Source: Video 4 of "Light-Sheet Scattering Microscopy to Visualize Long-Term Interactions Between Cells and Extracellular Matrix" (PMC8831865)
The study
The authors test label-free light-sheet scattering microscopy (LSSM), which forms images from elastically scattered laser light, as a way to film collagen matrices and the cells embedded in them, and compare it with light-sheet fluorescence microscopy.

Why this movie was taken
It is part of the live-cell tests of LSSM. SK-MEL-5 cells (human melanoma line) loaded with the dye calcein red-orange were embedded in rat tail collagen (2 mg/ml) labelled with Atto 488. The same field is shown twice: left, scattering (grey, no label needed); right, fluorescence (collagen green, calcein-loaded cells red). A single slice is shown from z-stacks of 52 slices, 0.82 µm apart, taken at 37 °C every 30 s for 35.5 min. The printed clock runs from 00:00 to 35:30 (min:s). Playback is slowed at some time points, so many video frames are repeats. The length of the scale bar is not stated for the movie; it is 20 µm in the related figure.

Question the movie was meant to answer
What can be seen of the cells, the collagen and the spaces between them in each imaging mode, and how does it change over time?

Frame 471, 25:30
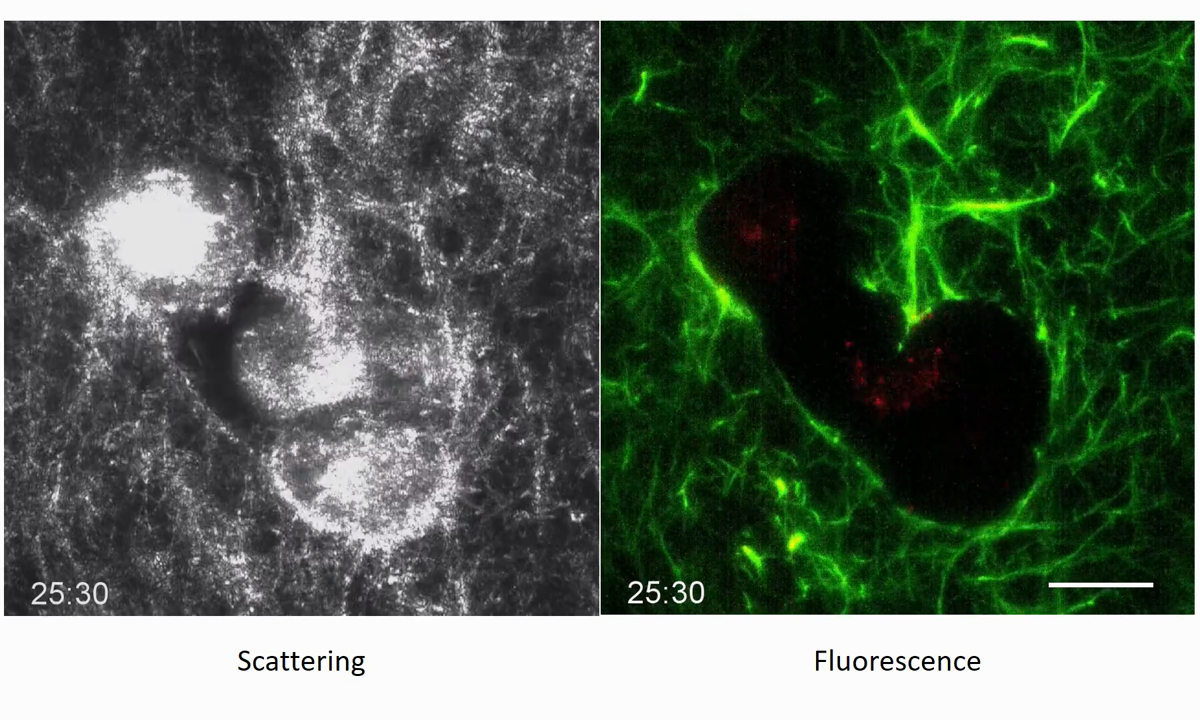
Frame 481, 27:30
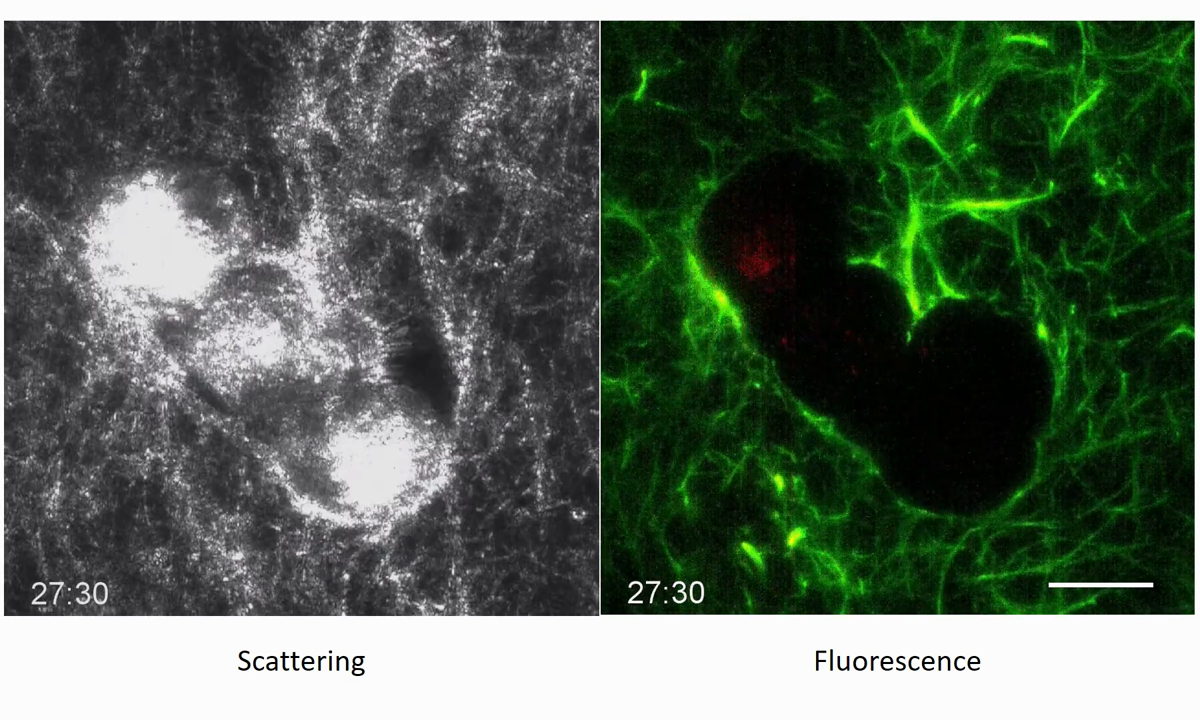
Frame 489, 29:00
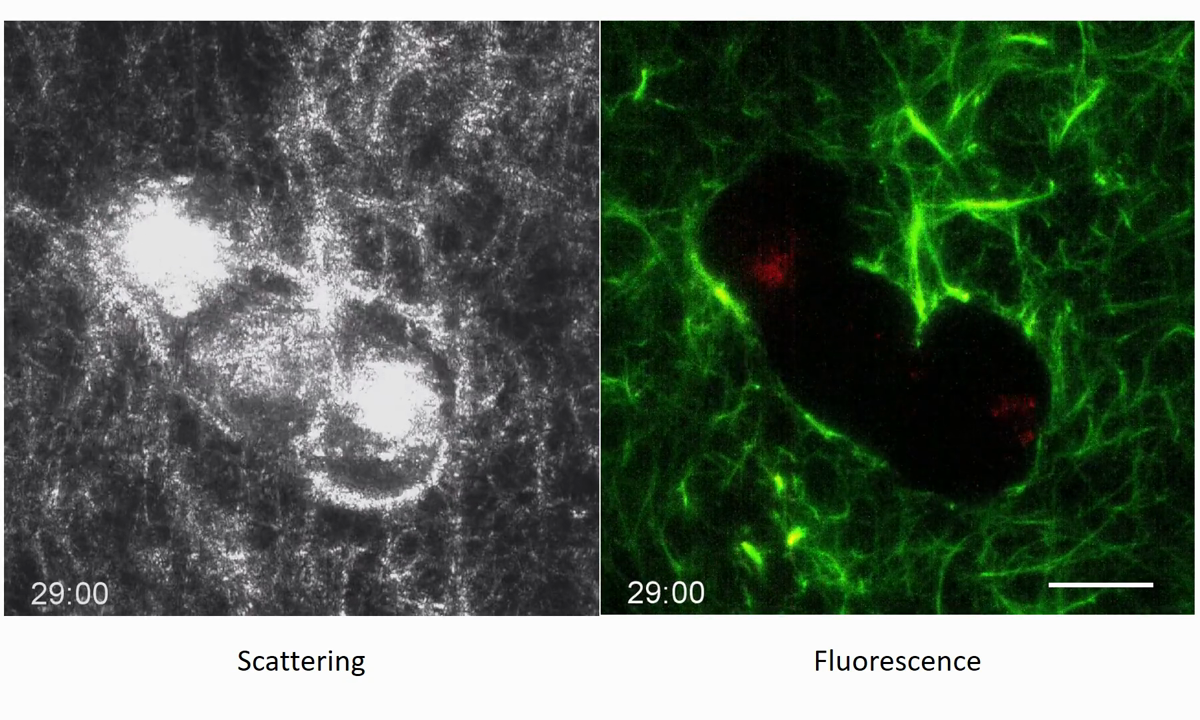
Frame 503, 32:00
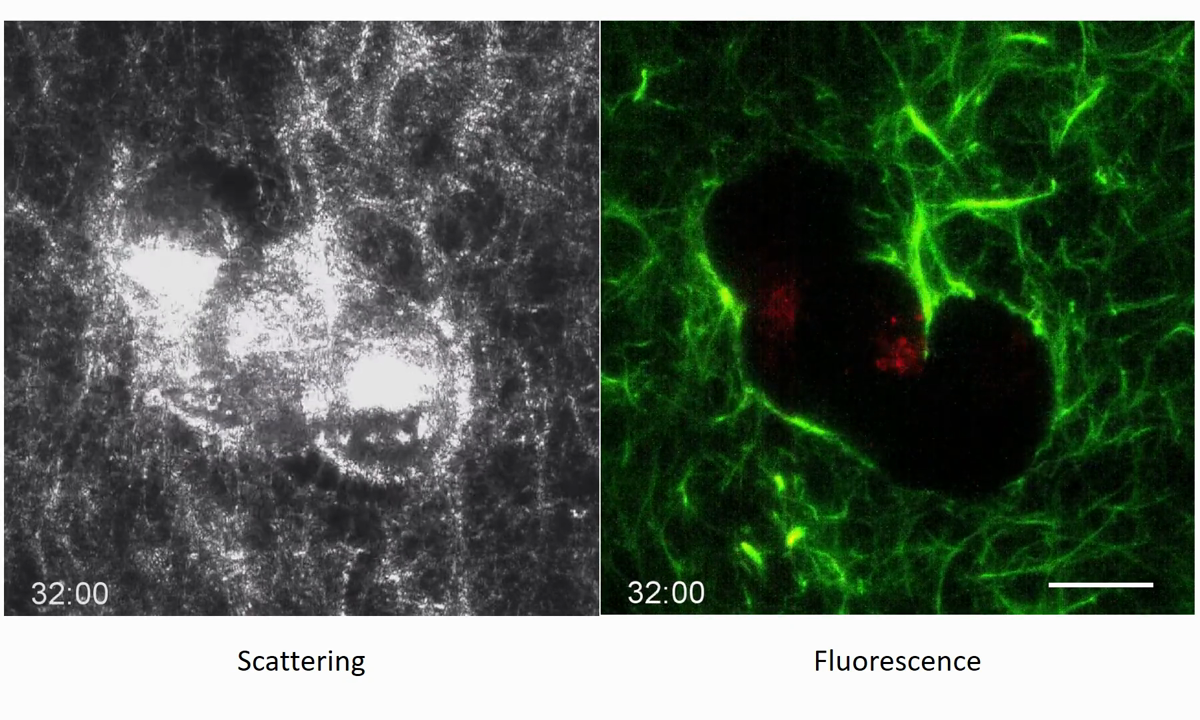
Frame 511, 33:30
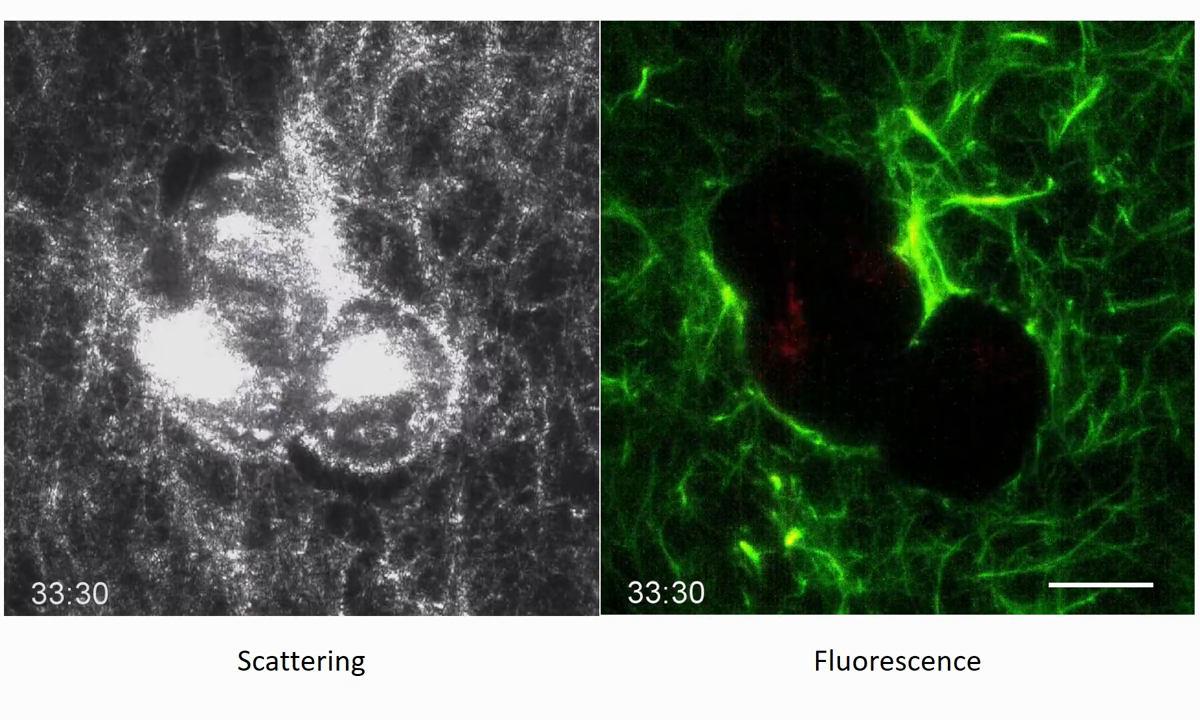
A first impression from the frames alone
Cell displacements look extremely fast for melanoma cells; the time base or the driver needs checking. Seen: by the printed clock and an assumed 20 µm bar, cores shift about 10-15 µm in 30-60 s (around 24:00-26:30, 28:30-29:00 and 32:30-35:30), and whole outlines relocate with them. Known: melanoma cells in collagen usually move at a few µm per minute or less, and retained live-cell dyes usually last much longer than a few minutes. Inference: there may be an unusual rapid mode, such as rolling or fluid-driven displacement in a loose chamber. Alternatively, the clock or interval may not mean min:s; an hours:minutes reading would make both speed and dye loss ordinary. I cannot tell which from the frames, but every rate in the notes depends on it.

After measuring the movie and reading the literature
Melanoma cell cores shift quickly in collagen pocket
In one group of three rounded melanoma cells in a collagen hollow, the bright granular core of each cell makes at least one fast jump within a minute or so by the printed clock; the stated 30-second interval agrees with that clock, but it is only partly shown that whole cells move, and the length scale is doubtful.

What could not be tested comes first: there are no raw timestamps, no z data, no membrane or motor label and no flow tracer, so neither the interval nor the cause is proven.

Three rounded SK-MEL-5 melanoma cells lie in one hollow in collagen. The first reader thought they moved too fast for melanoma and suspected the clock.

Fast core shifts are seen in 3 of 3 cells, in one movie. The third cell's bright core crosses 161 to 174 px between 24:00 and 26:30, with a largest step of 61 px. With the 104 px bar taken as 20 um that is up to 33 um, or 13 um/min. The upper core covers about 20 um in 1.5 min and the lower one about 10 um in one minute. Between bursts the median step is 1.5 to 2.5 um per 30 s.

Whether whole cells relocate is less clear. In the third cell the dark space on its left closes and one opens on its right, but the areas are 10333 and at most 1982 px, so shape change or movement in depth must contribute. Red clusters move the same way but less far than the cores. The lower core shifts inside a steadier outline. I count body relocation as supported in 1 of 3 cells. Collagen moves too, up to 28 px in all, but slowly.

The suspicion about the clock gains little. The 72 images follow even 30 s steps, and text, legend and figure labels agree; about 8 s of exposure fits within 30 s (inferred). Slower cells in Videos 5 and 9 count against it, but they are not matched controls. Red dye falls at least 85% by 07:00, while the same dye lasts for hours in Video 10; this may mean stressed cells and does not date the clock.

Length is the weaker calibration. Cells are 24 to 26 um wide here but about 11 to 15 um in Video 9, and a T cell in Video 7 would be about 30 um. Speeds may be twofold too high (inference). In diameters, the third core makes about 0.5 per minute, against at most 0.03 in Video 5.

The nearest paper opened reports rounded bleb cells at 8.5 to 17 um/min; melanoma lines also use bleb-based movement. My reading, about even odds, is active rearrangement plus core shifting in a loose pocket. Core movement alone, flow and injury remain open. The authors mention cells moving apart, with no speed in the parts I read (the Discussion was not read). This is a small case of a known kind.

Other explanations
1. Clock is hours:minutes. About 4%. For: slower cells in Videos 5 and 9. Against: text, legend and figure labels.
2. Another longer interval, for example 1.5 min. About 6%. For: the same slower cells. Against: the same statements. Pixels cannot decide.
3. Mainly core movement inside cells, cell shape change or passage through the slice in z. About 30%. For: unequal dark areas, red lag, lower cell's core inside its outline. Against: the dark space that closes left and opens right of the third cell.
4. Passive fluid flow in the pocket or drift. About 10%. For: cells are loose in a fluid space, collagen moves up to 28 px in all. Against: per-step collagen motion is much smaller than 35-60 px, and cells jump at different times in different directions.
5. Injury or light stress as the trigger. About 20%, may overlap with the best explanation or with 3. For: red signal falls at least 85% by 07:00 (start saturated) while green falls about 13%; the same dye in Movie 10 T cells is still visible near 3 h after 60 stacks. Against: cells keep outlines and keep moving for 28 more minutes. No viability marker. The dye loss could also be export or bleaching.
(1 and 2 concern the interval, 3-5 the cause.)

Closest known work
Nearest opened: PMC4328143 (passages): stable-bleb cells average 17.1 um/min under confinement and 8.5 um/min in zebrafish embryos, and the authors note a similar phenotype in various cancer lines. Same: rounded cells, similar speeds. Differs: zebrafish progenitors, persistent direction, measured cortical flow.
PMC8253594 (passages opened): leader-bleb migration of confined melanoma cells; speeds plotted, no values in the passages read.
PMC8423822 (passages opened): A375-M2 melanoma in channels; less adhesion gives faster blebbing cells.
PMC6089916 (passages opened): mass redistribution in amoeboid fibrosarcoma cells in collagen.
PMC4651903 (abstract only): amoeboid blebbing melanoma.
Left as new, at most: brief bursts with apparent place changes in one shared collagen pocket of SK-MEL-5 cells.

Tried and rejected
Dye loss as a clock: rejected, start saturated and another sample keeps the dye far longer. Automatic nearest-neighbour speeds in Video 9: rejected, links jump between cells. T-cell speed in Video 7 as a clock test: rejected, noisy centroid and doubtful scale. Speckle width as a scale test: not decisive. Red clusters as full confirmation of speed: rejected, they agree in direction but lag behind and may mix cells. Searches for oscillating or rotating cells in cavities returned nothing useful, which does not prove absence.

